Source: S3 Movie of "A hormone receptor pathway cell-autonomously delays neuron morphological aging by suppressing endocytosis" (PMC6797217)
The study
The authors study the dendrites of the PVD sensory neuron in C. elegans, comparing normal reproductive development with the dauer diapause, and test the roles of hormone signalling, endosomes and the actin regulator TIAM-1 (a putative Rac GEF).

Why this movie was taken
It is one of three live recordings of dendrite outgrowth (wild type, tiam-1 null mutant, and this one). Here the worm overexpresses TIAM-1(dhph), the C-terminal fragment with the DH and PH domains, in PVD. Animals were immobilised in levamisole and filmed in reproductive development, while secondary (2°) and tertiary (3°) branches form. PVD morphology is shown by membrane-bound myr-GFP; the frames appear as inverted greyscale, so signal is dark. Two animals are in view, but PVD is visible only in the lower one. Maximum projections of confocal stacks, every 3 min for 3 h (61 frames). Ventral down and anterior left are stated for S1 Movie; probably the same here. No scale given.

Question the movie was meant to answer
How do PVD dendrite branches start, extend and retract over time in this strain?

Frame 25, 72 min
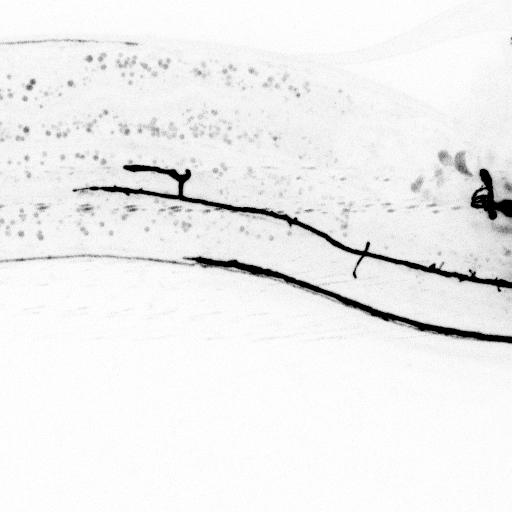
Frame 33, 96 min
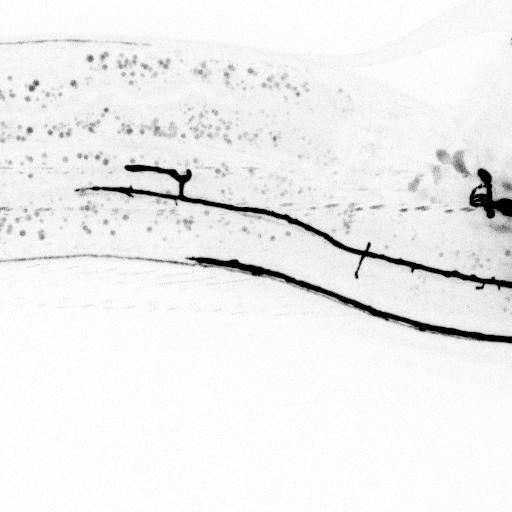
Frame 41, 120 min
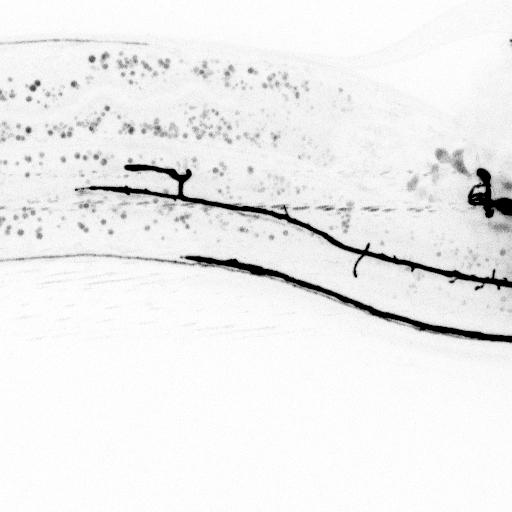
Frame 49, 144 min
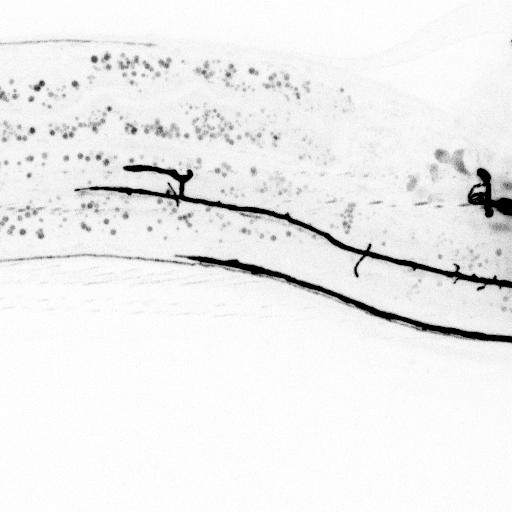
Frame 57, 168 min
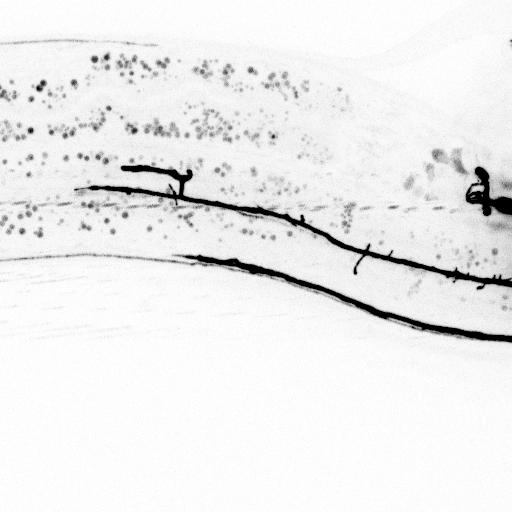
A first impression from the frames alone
Ventral spurs outlast dorsal spurs on the same stretch of PVD shaft. Seen: the footed ventral spur (from about 75 min), a second one further anterior (from about 117 min) and the small ventral spur left at 87 min last about an hour or more. Neighbouring dorsal spurs form clusters and mostly collapse within minutes to tens of minutes (78-87, 174-180 min). Inference: PVD may start branches on both sides but stabilise them better ventrally, through epidermal adhesion or ligand, muscle position or polarity within the shaft. Excess TIAM-1 DH-PH would then not override a sided stabilisation step. This is one animal, and some spurs are near the resolution limit.

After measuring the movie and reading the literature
Belly-side buds lasted longer in one stretch
On one stretch of one worm's touch-neuron dendrite, four of five belly-side buds lasted half an hour or more against two of 37 back-side buds, but the contrast is not robust when buds at the same spot are pooled, and the paper's other movies do not show a consistent sided rule.

PVD builds its arbor by sending small spurs out of the primary dendrite, many of which retract. The first reader proposed that in this TIAM-1(dhph) worm ventral spurs outlast dorsal ones.

The tests that would decide this - many animals, both mounting sides, ligand co-imaging, sax-7 or dma-1 mutants - cannot be run here. One that could be run weakens the claim. When spurs at the same spot are counted once, ventral beats dorsal at p<0.05 in only 1 of 9 detection settings, although a permutation of lifetimes over spots does so in 4 of 9.

What is seen is still clear by eye. On the posterior stretch, at the baseline setting, four of five ventral events but two of 37 dorsal ones reached 30 min, with medians of 66 and 6 min. The footed ventral spur stands from 75 to 180 min and another from 117 to 180 min. Two dorsal spurs are also durable: near x=493 from 114 to 177 min, and near x=455 from 141 to 174 min on an older stub. So six spurs were stabilised, four ventral and two dorsal, which is no significant difference. The contrast lies mainly in failed dorsal starts. On the whole shaft ventral events again last longer at the 3 px setting (6/18 against 4/62) but not significantly at 2 px, and one ventral event there overlaps gut signal.

The other movies give no consistent rule. In the tiam-1(o) movie the upper animal has long spurs only dorsally in the window counted (2/8 against 0/3). The lower animal has lasting footed ventral spurs by eye, but its counts do not favour ventral overall. In wild type, two windows do not favour ventral and one does (5/23 against 2/37). Granules contaminate these counts.

The best-supported account is stochastic sprouting with local, contact-dependent stabilisation, sampled over few events, plus a surplus of failed dorsal starts in this worm. That mechanism is inferred: no ligand, muscle or receptor is imaged. Nothing can be said about excess TIAM-1 from one animal. The paper pools both sides, finds this strain's retraction not different from wild type (Fig 4F) and models receptor-ligand stabilisation without sides (Fig 5).

The nearest opened paper, PMC13246438, already shows random PVD growth with ligand-dependent stabilisation. Only the side contrast, in one stretch of one worm, is left as new, and two early time-lapse papers could not be opened. A blinded count of starts and lifetimes by side in many worms, with left and right PVD recorded, would settle it.

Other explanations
1. True ventral stabilisation bias (epidermal ligand, muscle position, shaft polarity), about 10%. For: ventral 4/5 against dorsal 2/37 at baseline; footed ventral spurs in S2 lower by eye; one of three S1 windows. Against: two long dorsal spurs; site-level Fisher p<0.05 at 1 of 9 settings; S2 upper has long spurs only dorsally (2/8 v 0/3); two of three S1 windows do not favour ventral. The deciding tests (many animals, ligand co-imaging, sax-7 or dma-1 mutants, opposite mounting) cannot be run here.

2. Dorsal initiation bias rather than ventral stability, about 15%. For: 37:5 starts here; more dorsal than ventral detections in every window counted in the other animals (8:3, 19:16, 11:10, 15:11, 48:25, 37:23). Against: granules inflate those counts; starts cluster at 12 dorsal against 5 ventral spots, a smaller contrast; imaging depth and local tissue are not separated from side.

3. Artefact of segmentation, drift or focus, about 5%. For: many events are single-frame and about 3 px. Against: the long spurs are plain by eye, half-width is symmetric and drift is small in this window.

4. TIAM-1(dhph) effect: not testable from one overexpressing animal. Fig 4F reports its retraction ratio as not different from wild type.

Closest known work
Nearest: PMC13246438 (opened by passages). Same: stochastic growth and retraction of PVD 2° branches, with SAX-7/MNR-1 contact stabilising them. Differs: no dorsal-ventral lifetime comparison in the passages read, and not TIAM-1(dhph). What is left as new: only the side contrast in one stretch of one worm.

PMC8290545 (opened by passages): live PVD imaging; filopodia proposed to be stabilised when receptors bind ligand and retracted otherwise; mainly 4° branches, no side comparison seen.

PMC4169376 (opened by passages): 2° growth and retraction speed in wild type and kpc-1; no side-specific lifetime seen.

PMC8321406 (opened by passages): PVD element classes roughly symmetric about the midline; static, no lifetimes.

PMC6370339 (opened by passages): TIAM-1 overexpression raises branch number, the DH/PH domain suffices for 2°/3° branches; no side comparison seen.

PMC4578882 (opened by passages): no dorsal-ventral asymmetry seen.

Smith 2010 (PMC2919608) and Smith 2013 (PMC3795438) could not be opened and remain unchecked.

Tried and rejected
Automatic scoring of S2 and S1 is contaminated by gut granules touching the shaft and by jumps in x-registration that can split events; it is reported because it did not support the claim, and was read with the straightened strips. The idea that ventral yields significantly more stable spurs is unsupported (4 against 2, p=0.69). My earlier reading that wild type simply shows no sided difference was too strong: windows differ in direction. Searches for a published PVD side bias in lifetime found none.

